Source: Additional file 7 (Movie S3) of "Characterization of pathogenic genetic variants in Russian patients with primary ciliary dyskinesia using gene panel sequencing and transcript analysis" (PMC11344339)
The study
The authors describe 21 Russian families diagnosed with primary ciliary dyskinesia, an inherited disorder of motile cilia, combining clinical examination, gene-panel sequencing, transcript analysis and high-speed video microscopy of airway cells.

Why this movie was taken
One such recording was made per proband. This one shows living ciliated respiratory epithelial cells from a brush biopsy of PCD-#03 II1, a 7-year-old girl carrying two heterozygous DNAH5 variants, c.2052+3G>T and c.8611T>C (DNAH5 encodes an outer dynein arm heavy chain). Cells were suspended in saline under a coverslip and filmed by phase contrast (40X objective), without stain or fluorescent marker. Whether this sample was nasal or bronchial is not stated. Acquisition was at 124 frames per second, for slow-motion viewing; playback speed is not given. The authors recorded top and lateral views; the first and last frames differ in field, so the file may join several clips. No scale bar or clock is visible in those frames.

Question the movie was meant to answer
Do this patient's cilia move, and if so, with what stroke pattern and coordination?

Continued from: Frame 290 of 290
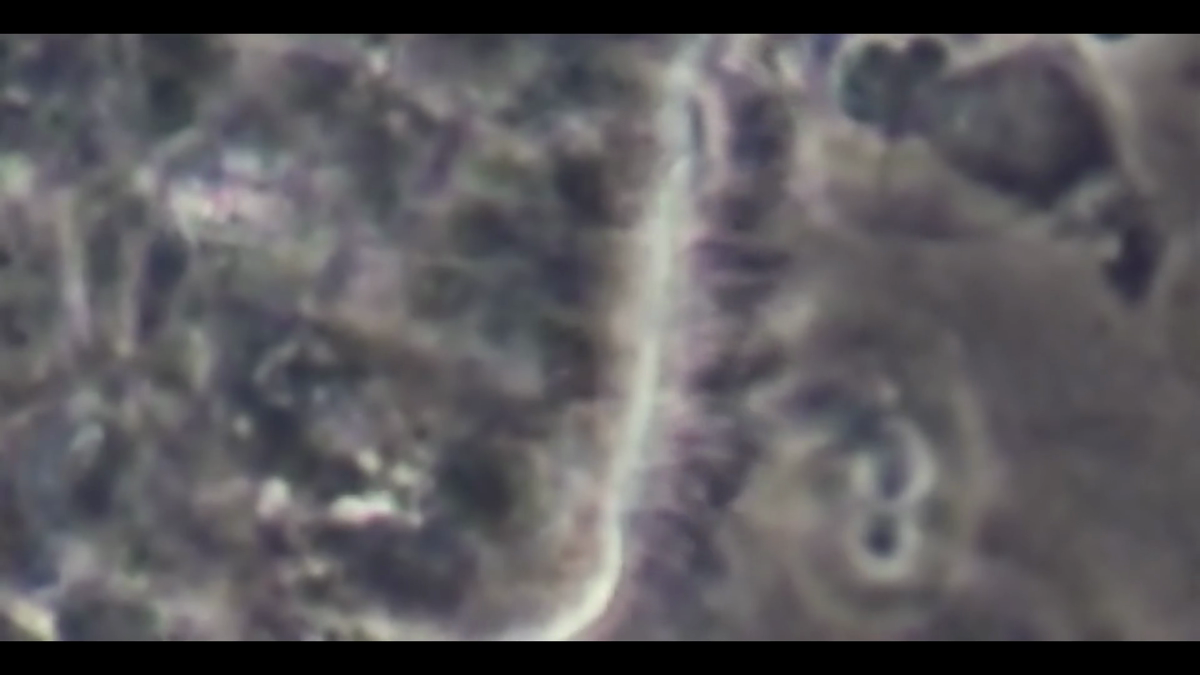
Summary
Airway cilia bend when dyneins slide neighbouring microtubule doublets; outer arms, including the DNAH5 motor, supply much of the power and beat rate. This girl's cells have built ciliary fringes, and most of the cilia that can be followed beat to some degree. The movie spans about 2.3 s if every camera frame was kept, or about 3 s if, as regularly spaced larger movements suggest, some were skipped.

In the first epithelium (frames 1–145), two tufts repeatedly hooked toward the far corner and loosened, partly out of step. The clearer one repeated about every 21 frames, roughly 4.5 to 6 cycles per second. Cilia in the corner made smaller, slightly quicker bends. A dark sphere beside the fringe rocked by about a tenth of its diameter, with little net travel.

The recording then cut to a second epithelium (frames 146–290). There one tuft arched, gathered toward the border's curved end and reopened about every 20 frames, roughly five to six cycles per second. The adjoining clump curled and extended with the same period. Upright shafts midway along the border stayed near perpendicular but came to rock through a small angle on a slower rhythm, about every 26 frames. Bodies in the saline stayed put. Force therefore reached the fluid locally, probably through residual outer arms or inner arms, without visible clearance.

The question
Largely answered. The cilia move: frames 1–145 show repeated hooking and loosening, and frames 146–290 show a repeated arch-and-gather cycle. Amplitude varies from large bends to the slight rocking of the upright shafts, so the pattern is uneven and not uniform immotility. The rate is about half or less of the 12 Hz reported for healthy nasal cilia at room temperature (PMC8305583). In another patient with two DNAH5 variants, beat frequency averaged 0.66 Hz and ranged up to 5.8 Hz, with some cilia only partly immotile (PMC13598022), so beating like this is compatible with a DNAH5 defect.

Coordination is local: shafts bend together within tufts, and the active tuft and its adjoining clump keep one rhythm (frames 146–290), but other patches on the same border keep different rates and no travelling wave is established. The effective stroke's direction and the exact frequency remain unsettled. Brushing damage or sample age could also alter beating, so the movie alone cannot assign the pattern to DNAH5.

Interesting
1. Patches on one border beat at different rates and amplitudes (about 20 frames per cycle for the active tuft, about 26 for the upright shafts, clearest in frames 200–290). If the variants leave a little working dynein, cells may differ in how much reaches their axonemes; local damage or adhering material is also possible. The contrast is clear, its cause uncertain. Filming cells regrown in culture, then staining the same cells for DNAH5, would test this.

2. The clump curls as its active neighbour arches and extends as it gathers (frames 146–290). Its rhythm is at least as regular as the tuft's, which favours its own beating, but weak cilia could also be carried by fluid drag or contact, so visible motion could overstate working motors. I am confident of the coupling, unsure of its source. Raising fluid viscosity, or arresting the active tuft with a laser, would show whether the clump moves alone.

3. The dark sphere rocks without net travel (frames 1–145). Strokes may be too symmetric to pump, or the sphere may be tethered. Confidence in weak pumping is low; tracking free microbeads at full frame rate, in warmed saline, would separate these.

